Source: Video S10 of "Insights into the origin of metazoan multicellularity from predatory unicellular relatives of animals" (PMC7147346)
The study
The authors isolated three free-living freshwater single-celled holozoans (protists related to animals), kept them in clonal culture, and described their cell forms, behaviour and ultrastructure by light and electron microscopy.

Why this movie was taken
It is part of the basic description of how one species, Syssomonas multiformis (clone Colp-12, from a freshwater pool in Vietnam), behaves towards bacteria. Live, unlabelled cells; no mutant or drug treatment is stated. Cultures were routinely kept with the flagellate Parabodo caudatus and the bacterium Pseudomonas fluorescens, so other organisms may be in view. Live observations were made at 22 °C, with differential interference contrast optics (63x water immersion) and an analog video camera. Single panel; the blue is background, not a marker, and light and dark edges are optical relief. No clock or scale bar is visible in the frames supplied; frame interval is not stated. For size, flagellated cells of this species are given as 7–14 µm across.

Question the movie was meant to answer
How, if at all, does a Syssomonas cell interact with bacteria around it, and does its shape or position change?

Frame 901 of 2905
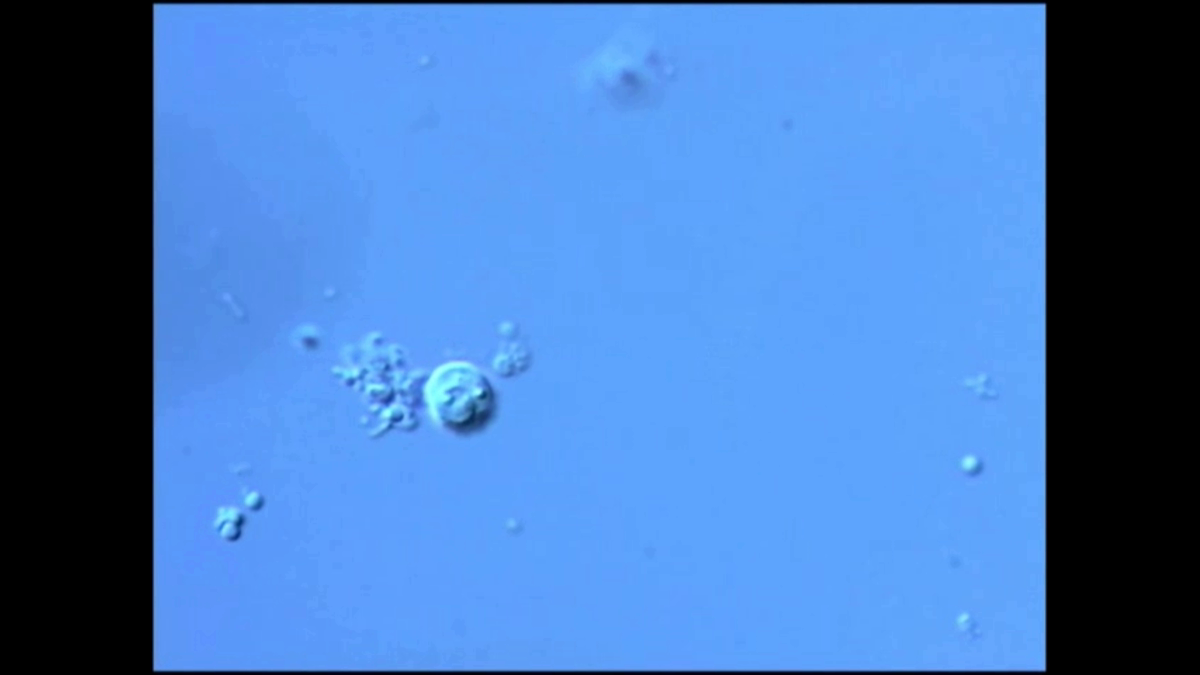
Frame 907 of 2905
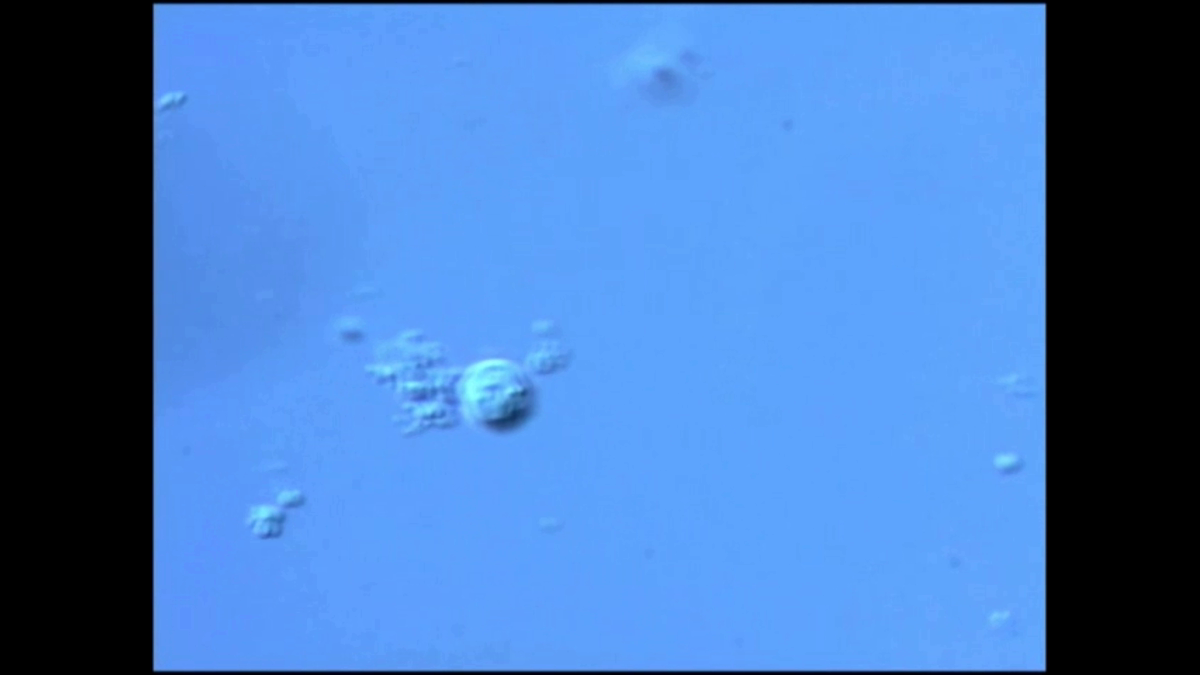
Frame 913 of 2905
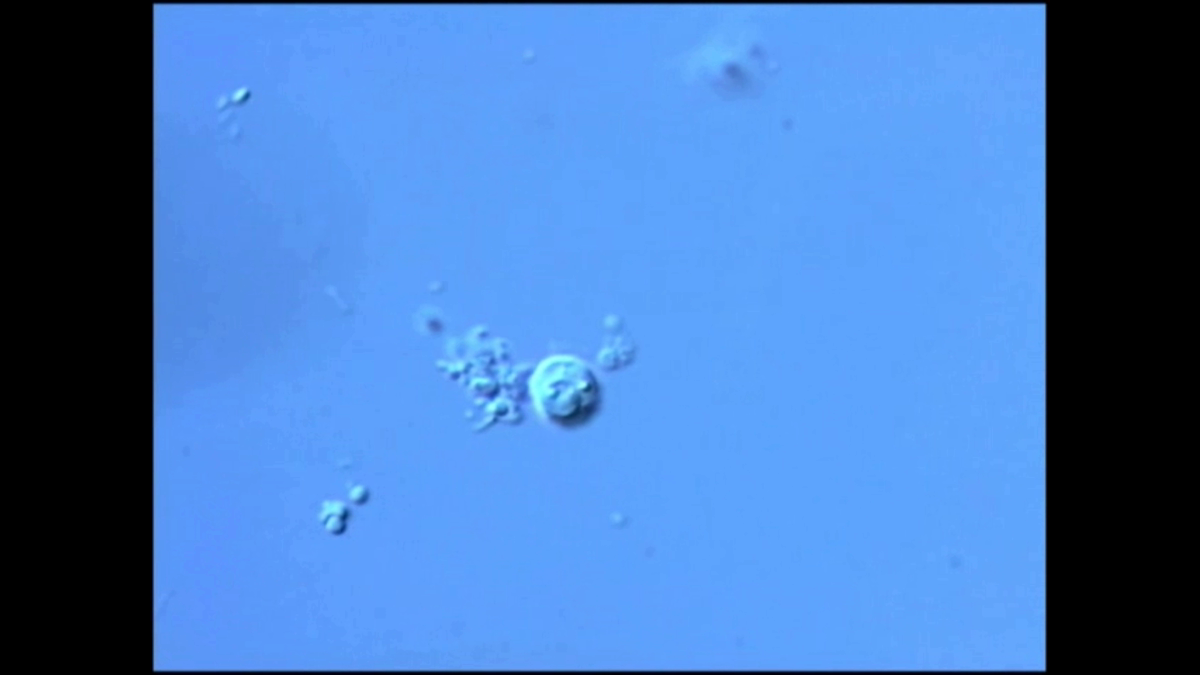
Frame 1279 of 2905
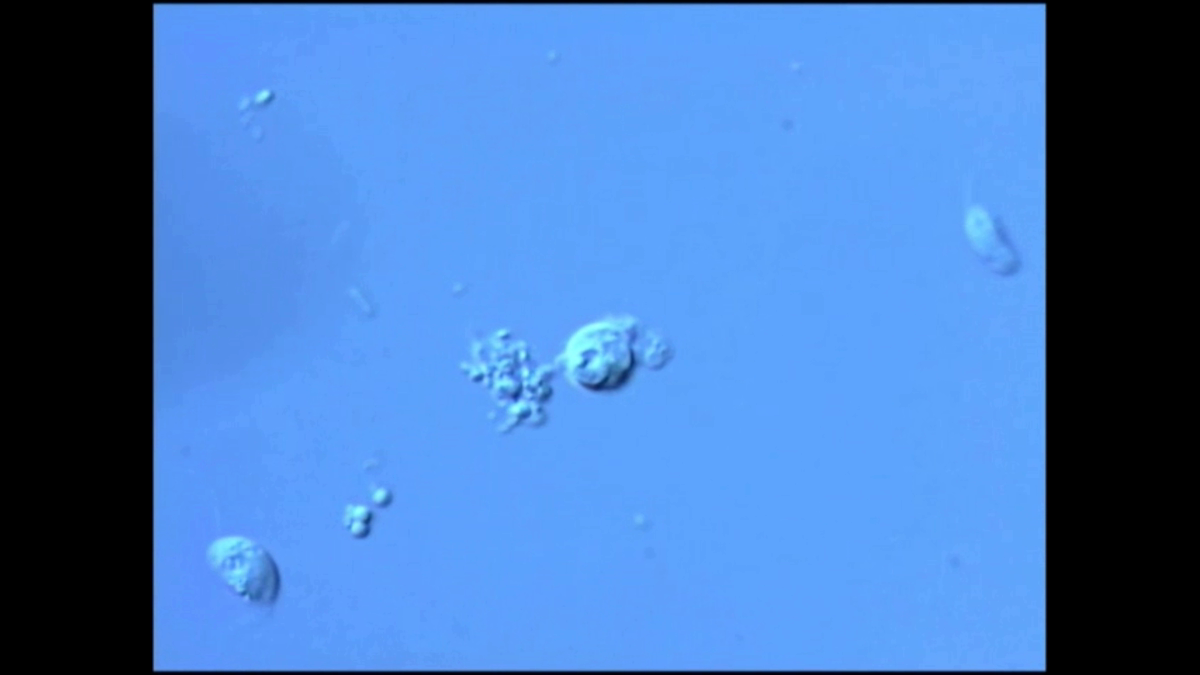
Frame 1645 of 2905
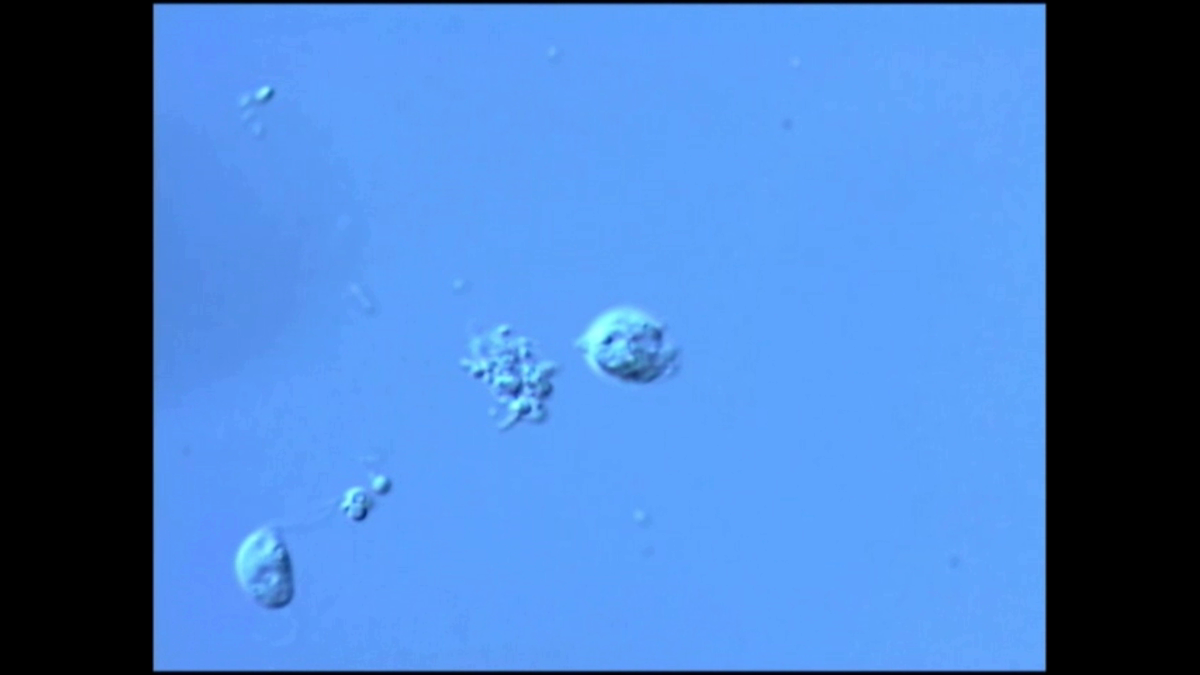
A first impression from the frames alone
The cell extends toward the small loose clump although it already touches the larger one. Seen: the cell abuts the larger clump from about 901, yet no lobe forms there. The lobe forms on the side of the small clump, and the cell then leaves the larger clump, which looks unchanged. Inference: the cell may discriminate by mobility, size, surface chemistry or bacterial identity. A cell polarity set beforehand, or a non-bacterial nature of the larger clump, would also explain it.

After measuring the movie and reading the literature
Cell eats small bacterial clump, leaves larger one
In one filmed encounter, a single-celled relative of animals engulfed a small clump of bacteria lying ahead of it while its side rested against a larger clump that it left untouched, and its course before contact already favoured the small clump, so the film does not show a choice.

This is one cell in one encounter, so it cannot establish a choice. The tests that would (many cells, matched clumps at equal bearing, identity of the larger clump) cannot be run on this movie. The one test I could add, whether the cell's course was independent of the small clump, came out partly against my preferred reading.

What is seen is sound. Syssomonas is a flagellated predator that can crawl with lobes and take up bacteria. Here a rounded cell abuts a larger beaded clump from about frame 650-700. It sends a lobe onto a smaller clump, labelled bacteria, reaching it at about 1160-1190, and takes it in by about 1700. The side against the large clump forms only a trailing point, which parts at about 1300. The large clump keeps its form: 8 of 8 later images match a pre-contact frame at 0.95-0.98. 'Loose' needs care: the small clump was shifted by a Parabodo, sat still, then was pushed 3 µm by the cell.

The two clumps were not evenly placed. From 601 to 1201 the cell moved almost straight up past the large clump, 40-46° off the small one's bearing, by internal texture; the outer rim agrees from 601 to 1061. It turned right mainly afterwards. A faint fringe lay on the leading edge, though a second measurement did not confirm its growth. Over frames 1-360 the cell kept a median of 8.2 µm from the small clump and 19.4 µm from the large one, overlapping the small one repeatedly without engulfing it; differing focus leaves true contact uncertain.

Against a course blind to the small clump: before the Parabodo moved it, that clump lay almost straight ahead of the cell, within about 20-25° of its path. The front may therefore have been set by the clump's earlier place.

The simplest account, inferred at about 50%, is that a front lobe took the food ahead, with local guidance at the end. It fits the paper's statement that amoeboflagellates crawl by anterior lobopodia and take up bacterial clusters, and known front-biased pseudopods elsewhere. Guidance by the small clump alone, a mechanical limit, chemical rejection and an inedible large clump remain open. In Video S3, 0 of 2 small clumps met by one cell was removed in sampled frames, so leaving a clump is not peculiar to large ones.

The engulfment is the source paper's own result; only the uneaten neighbour is unreported in what I read.

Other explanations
1. Guidance by the small clump alone, before or at contact, without comparing the two (about 20%). For: early course towards its old site, late turn onto it. Against: no steering towards its new place from 601 to about 1081-1201, about 500 frames.
2. Mechanical or size limit (about 12%): the large clump is about 12-13 µm, wider than the cell, and never moved, while the small one yielded when pressed. Against: no attempt on the large clump was seen; in Video S3, 0 of 2 small clumps was removed, so small size is not enough.
3. Active discrimination by chemistry or identity (about 10%). For: simultaneous contact, opposite outcomes. Against: repeated early contact or overlap with the small clump brought no engulfment, although overlap in projection at differing focus may not be true contact.
4. Large clump not edible (about 8%). Only the small one is labelled 'Bacteria'. Parabodo stays against the large clump at about 1880-2050, a weak hint of food.
5. Stage or splice artefact: rejected. The focus change at 1071 does affect when the lobe is first seen.

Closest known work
Nearest, opened: PMC7147346, the source. Same species, same movie, same feeding on a bacterial cluster by pseudopodia. What is left as new is only the incidental description that a touching, larger clump was not eaten in this one encounter.
PMC7465517 (opened, passages): review, new pseudopods arise mainly in the front 30% of polarised cells; same logic as the front reading, other organisms, no prey choice.
PMC7895527 (opened, passages): flagellate-to-amoeboid switch in confined choanoflagellates; no feeding choice.
PMC3791455 (abstract only): macrophages lift surface-bound E. coli by filopodia then lamellipodium; adhesion as a barrier; animal cells, single bacteria.
PMC3716708 (abstract only): phagocytosis of staphylococci adhering to surfaces.
PMC5898755 (abstract only): flagellates and a bacterium with inducible grazing defence; population data.
PMC4012994 (abstract only): choanoflagellate prey capture by collar.

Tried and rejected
Stage shift or splice as the cause: rejected. Pull on the large clump (+4 px at 1241-1281): separate debris shifts equally. A course wholly independent of the small clump: not supported, since the earlier course pointed within about 20-25° of its old site. Flagellum as tether to the large clump: not resolvable after about 541. Growth of the fringe: not confirmed. Early small-clump positions from a check had low scores and were replaced by a check. Tether to the small clump itself: only confinement near it is claimed. A thin wisp left of the small clump at about 601-746 is unidentified.

